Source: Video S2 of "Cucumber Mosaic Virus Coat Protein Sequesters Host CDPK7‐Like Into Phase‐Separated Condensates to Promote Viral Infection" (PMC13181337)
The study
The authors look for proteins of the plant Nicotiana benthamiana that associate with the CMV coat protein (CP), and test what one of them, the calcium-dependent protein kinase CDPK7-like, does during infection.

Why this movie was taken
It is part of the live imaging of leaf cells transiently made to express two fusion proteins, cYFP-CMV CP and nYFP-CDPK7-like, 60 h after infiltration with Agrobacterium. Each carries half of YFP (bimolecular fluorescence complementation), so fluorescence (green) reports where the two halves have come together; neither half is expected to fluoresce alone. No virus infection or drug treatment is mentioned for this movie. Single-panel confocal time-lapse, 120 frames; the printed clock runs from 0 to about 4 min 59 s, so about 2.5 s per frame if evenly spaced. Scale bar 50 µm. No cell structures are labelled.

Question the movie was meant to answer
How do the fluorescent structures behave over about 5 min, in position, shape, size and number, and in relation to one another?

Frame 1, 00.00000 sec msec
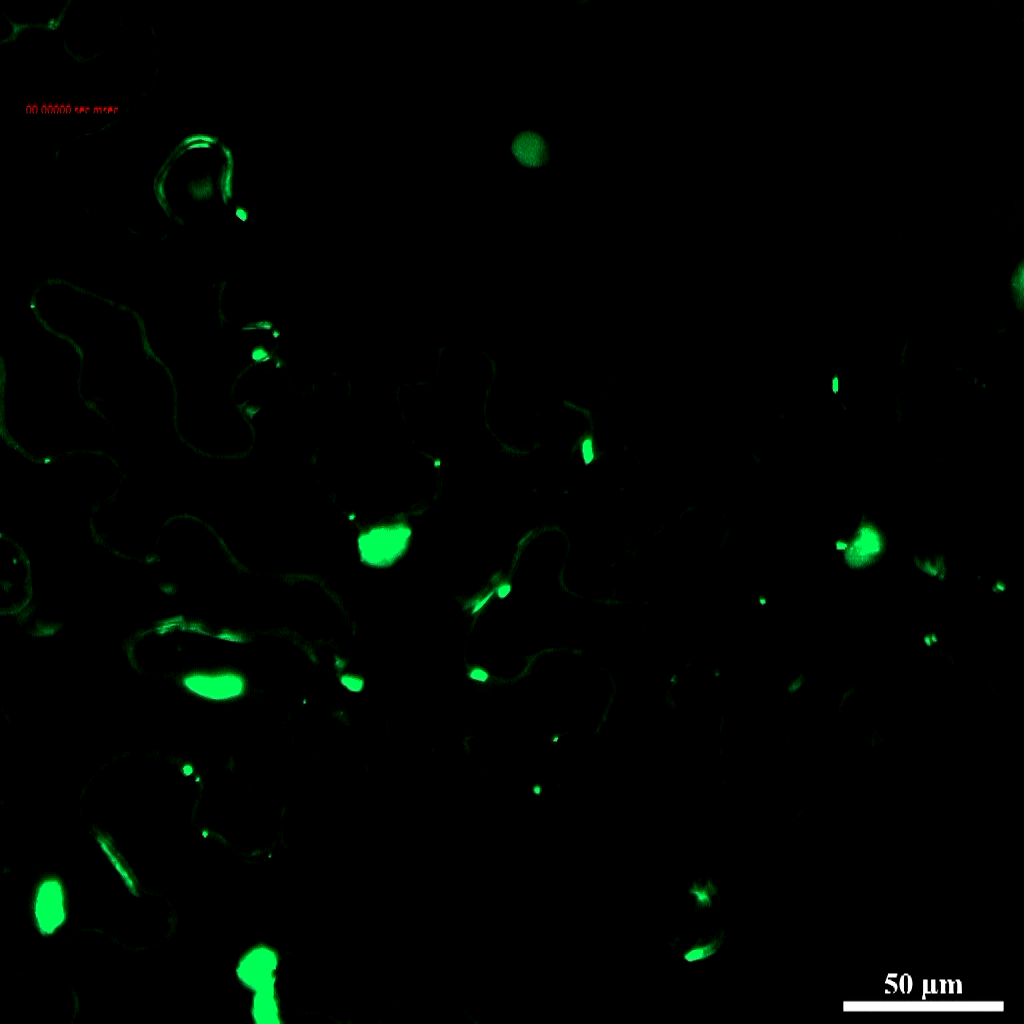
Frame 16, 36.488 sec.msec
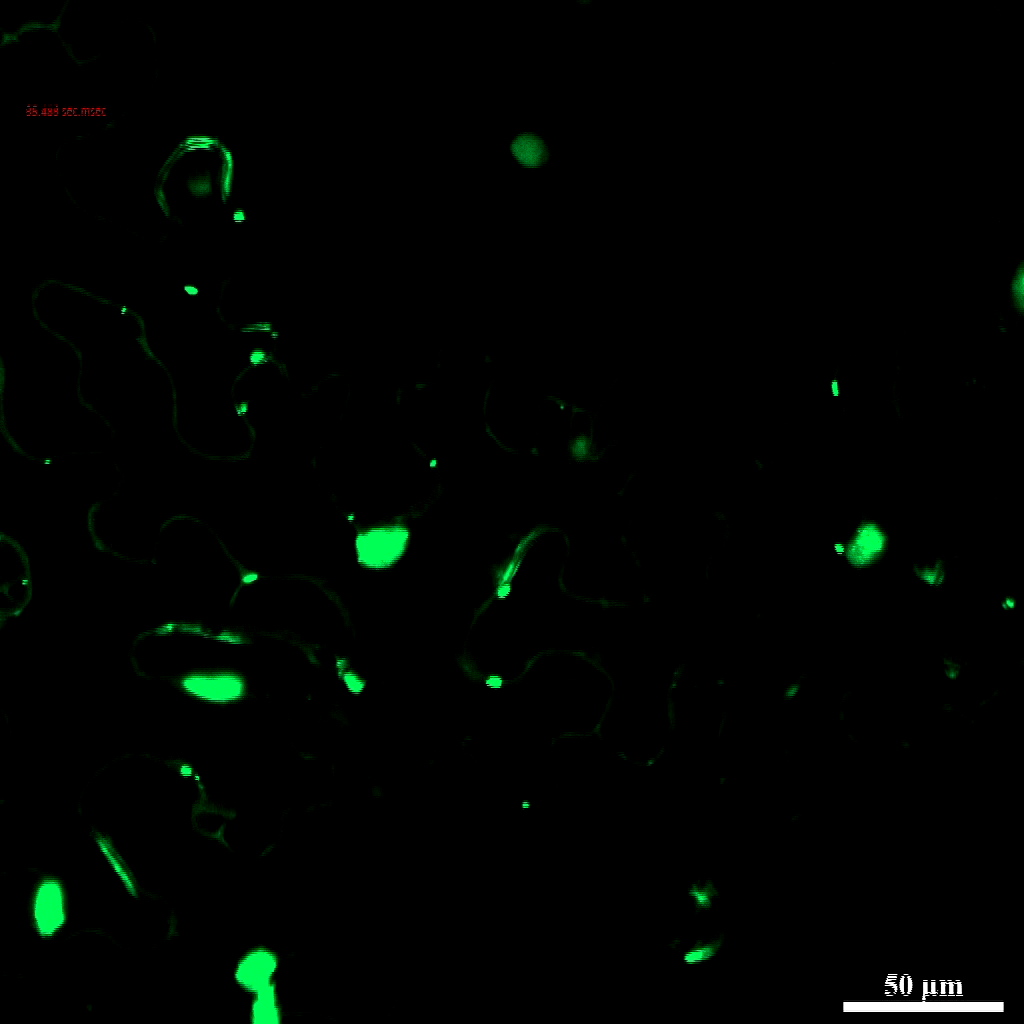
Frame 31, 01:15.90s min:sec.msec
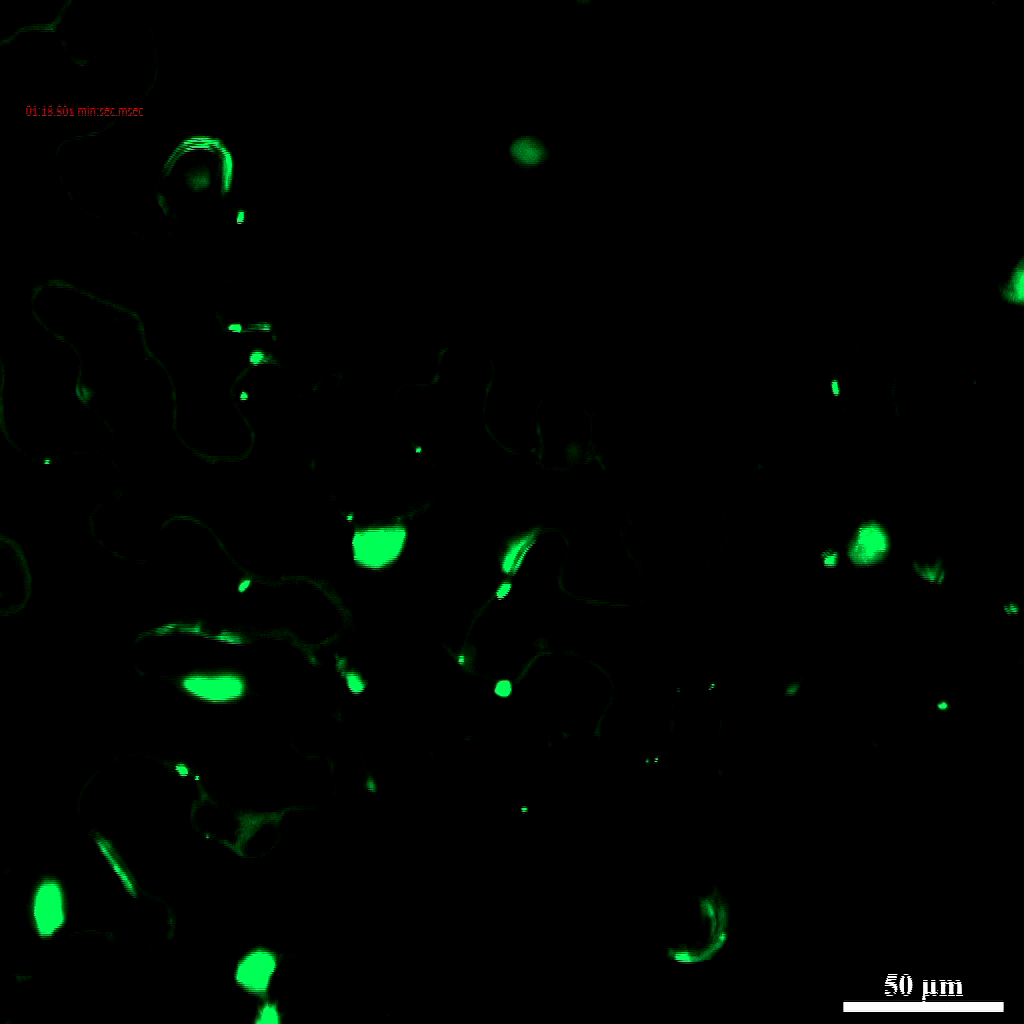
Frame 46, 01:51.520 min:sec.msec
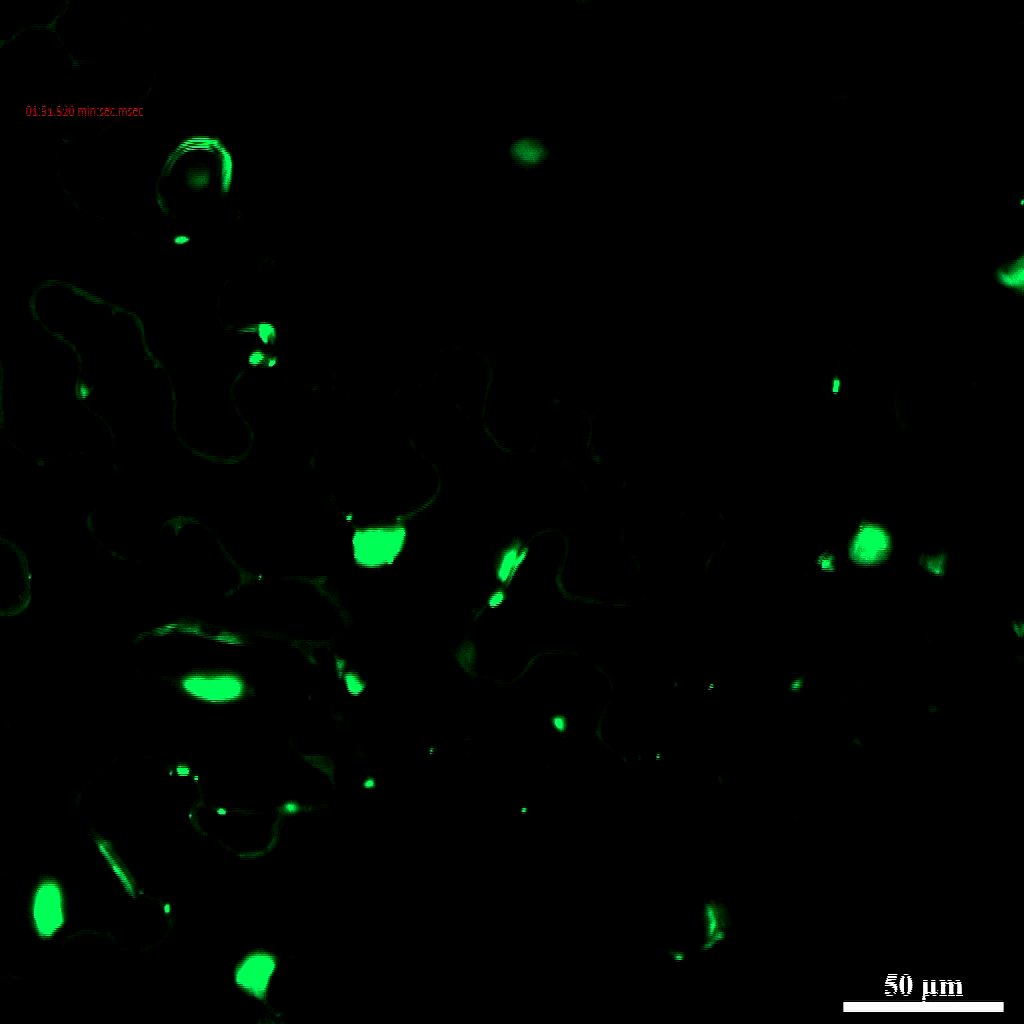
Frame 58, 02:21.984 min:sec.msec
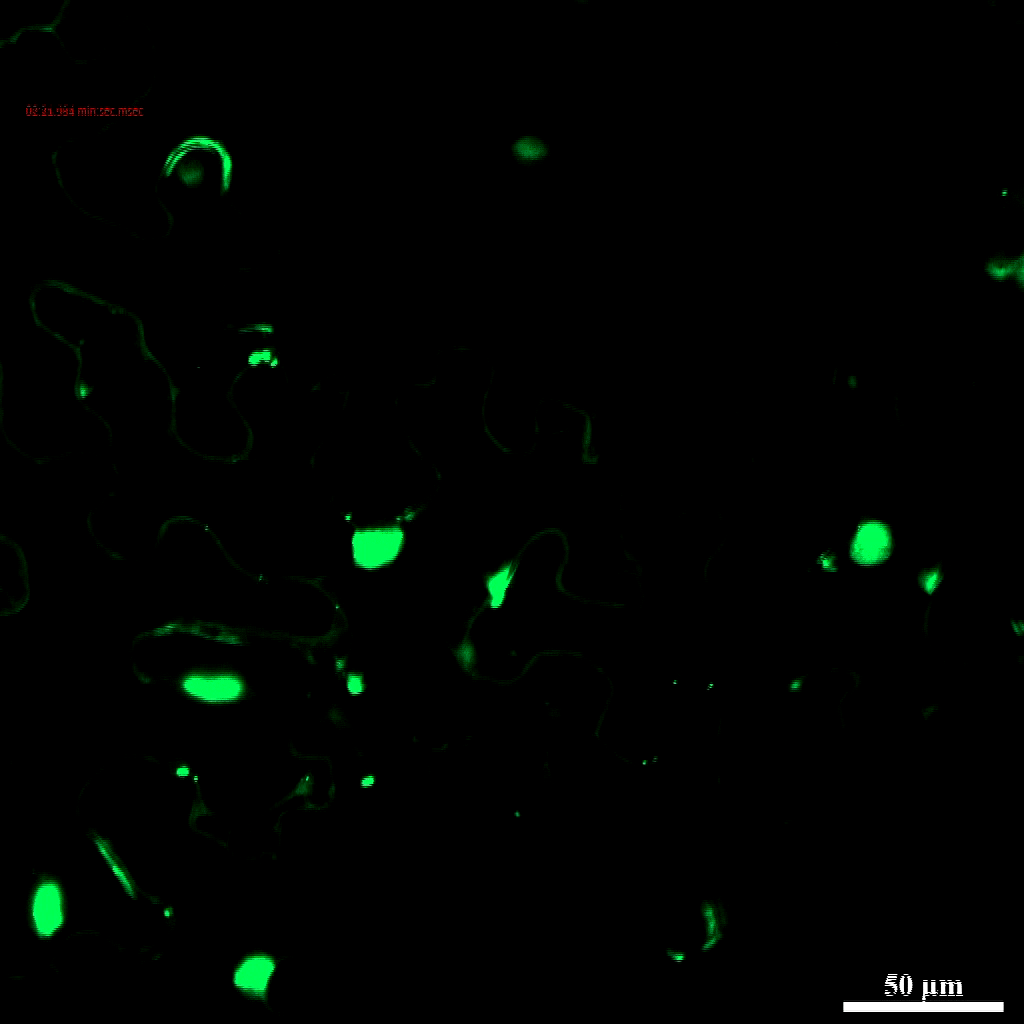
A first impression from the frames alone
A body anchored for over 3 min becomes compact and bright, then is released and delivered to the round mass. Seen: a dim spindle holds almost the same place from frame 1 to about 79, sharpens and shifts a few µm between 82 and 92, creeps until 109, then apparently travels to the round mass by 116-120. Compaction comes well before fast movement. This suggests a detachment step (loss of a tether or of spreading on a surface) before streaming takes it. Rising into focus could give the same brightening, and identity during the last fast steps is inferred.

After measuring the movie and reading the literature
A parked blob brightens, later joins a mass
In a leaf cell, one dim protein blob stays near one spot for over three minutes, drifts and brightens, and about 50 seconds later travels to a larger mass, but most other departing blobs do not become rounder first, so a rounding step that frees them is not supported.

What would decide the cause is missing: there is no z-stack, no marker for actin or membrane, and no inhibitor. Focus, growth, tethering and streaming are therefore inferred, not shown.

What is seen, for one body in one movie: a small fluorescent body below the large round mass stays within about 2 µm for some 200 s, shifts 4.8 µm during frames 80-93, creeps 2.2 µm further, then runs to the mass at up to 5.4 µm/s in frames 113-117. Its in-flight signal and area are steady, so it is very probably one object. Stage drift is excluded by reference bodies.

The claimed order, compaction then release, is weak even for this body. Signal rises about 1.8-fold at constant footprint. Fits place most loss of elongation before frame 41. The body is roundest at frames 89-97, then becomes elongated again before it leaves (late fits are limited by saturation). Brightness tracks position (r = 0.91), which fits movement into the optical section but also fits any change over time.

Across other departures the order is not consistent. Rounding precedes 3 of 15 machine-found launches in S2 and S1, no more than in control windows (p = 0.32). Brightening with rounding precedes 2 of 15. Bright bodies leave with flat signal in both movies, and 27 of 39 strong brightenings in S2 are not followed soon by a fast step.

Two results go against the streaming-and-focus reading. A neighbouring crescent-shaped body leaves within three frames and joins the same flank, but such a pair is expected by chance in 30% of shuffles, so it does not prove a shared streaming burst. Brightening alone precedes 5 of 15 launches against 10-17% of control windows (p about 0.04, unadjusted, small and unvalidated sample). A weak link between brightening and departure stays open; it could come from focus as well as from detachment.

The paper presents the movie as fusion, and Figure 2A shows the same mass with another body. Figures 1I and 7A are static. The paper states that condensates occur at the plasma membrane; I could read only the legend of that figure. The nearest known result is passive, intermittent transport of inert viral-protein inclusions in the same plant (PMC4591342). What is left as new is one body's history, with no demonstrated mechanism.

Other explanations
1. Detachment preceded by rounding (first reader), ~15%. For: this body is roundest at 89-97, before it leaves; the crescent body condenses from 109 to 112 and leaves (aspect ratio x0.61, signal x1.3); condensates are reported at the plasma membrane; the weak brightening excess above. Against: only 2 of 15 launches show brightening and rounding in the ~20 s before, and this body, whose change was ~50 s earlier, is not among them (x1.25 signal, aspect ratio x1.14). A bright body at (233,220) leaves at frame 45 with flat signal while elongating in flight, and a bright S1 body leaves at frame 70 with flat signal. Of 39 large brightenings in S2, 12 are followed by a fast step and 27 are not within ~22 frames. Tracks were machine-linked; only a few were checked by eye, and at least one (frame 102, x6) looks like a linking error.
2. Real growth by recruitment or absorption, ~15%. For: signal rises. Against: no fusion into it seen, footprint constant. Not separable from focus here.
3. Artefact of drift, bleaching or mistaken identity, ~5%. Against: static references, in-flight signal and area, stepwise path. Line combing from scanning is present but does not create the path.
The remainder is undecided.

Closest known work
Nearest: PMC4591342 (opened, passages): inert mCherry-µNS viral-protein inclusion bodies in N. benthamiana move passively with cytosol flow, and low mean speed is attributed to time in relatively immobile cytosol outside flow routes. Same: foreign protein body, same plant, dwell then transport. Left as new: one body's brightening before transport and its delivery to a larger mass, for a CP-CDPK7-like condensate.
PMC13680970 (opened, passages): runs and pauses of organelles in N. benthamiana; anchors lengthen pauses. Different cargo.
PMC12366689 (opened, passages): RSMV P condensates move, fuse and split in N. benthamiana; no dwell or release analysis seen.
PMC10203268 (abstract opening only): wetting and dewetting of condensates on membranes in vitro.

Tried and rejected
Compaction at conserved signal: rejected. Stage drift: rejected. Shared launch time as proof of streaming: withdrawn, permutation p=0.30. Coupling of spindle drift to mass drift: both shift right and up at 80-93, but step correlations are near zero or negative. Global focus change: not supported; one reference dims steadily while others stay flat. Box at (835,455) misplaced and discarded. Fits at 113 and 115 failed. Fusion after arrival cannot be shown: the mass is saturated and keeps a side lobe to frame 120. An earlier by-eye count of about four brightening launches in S2 is replaced by the measured 2 of 11. The S1 list of brightenings was cut by the print limit.

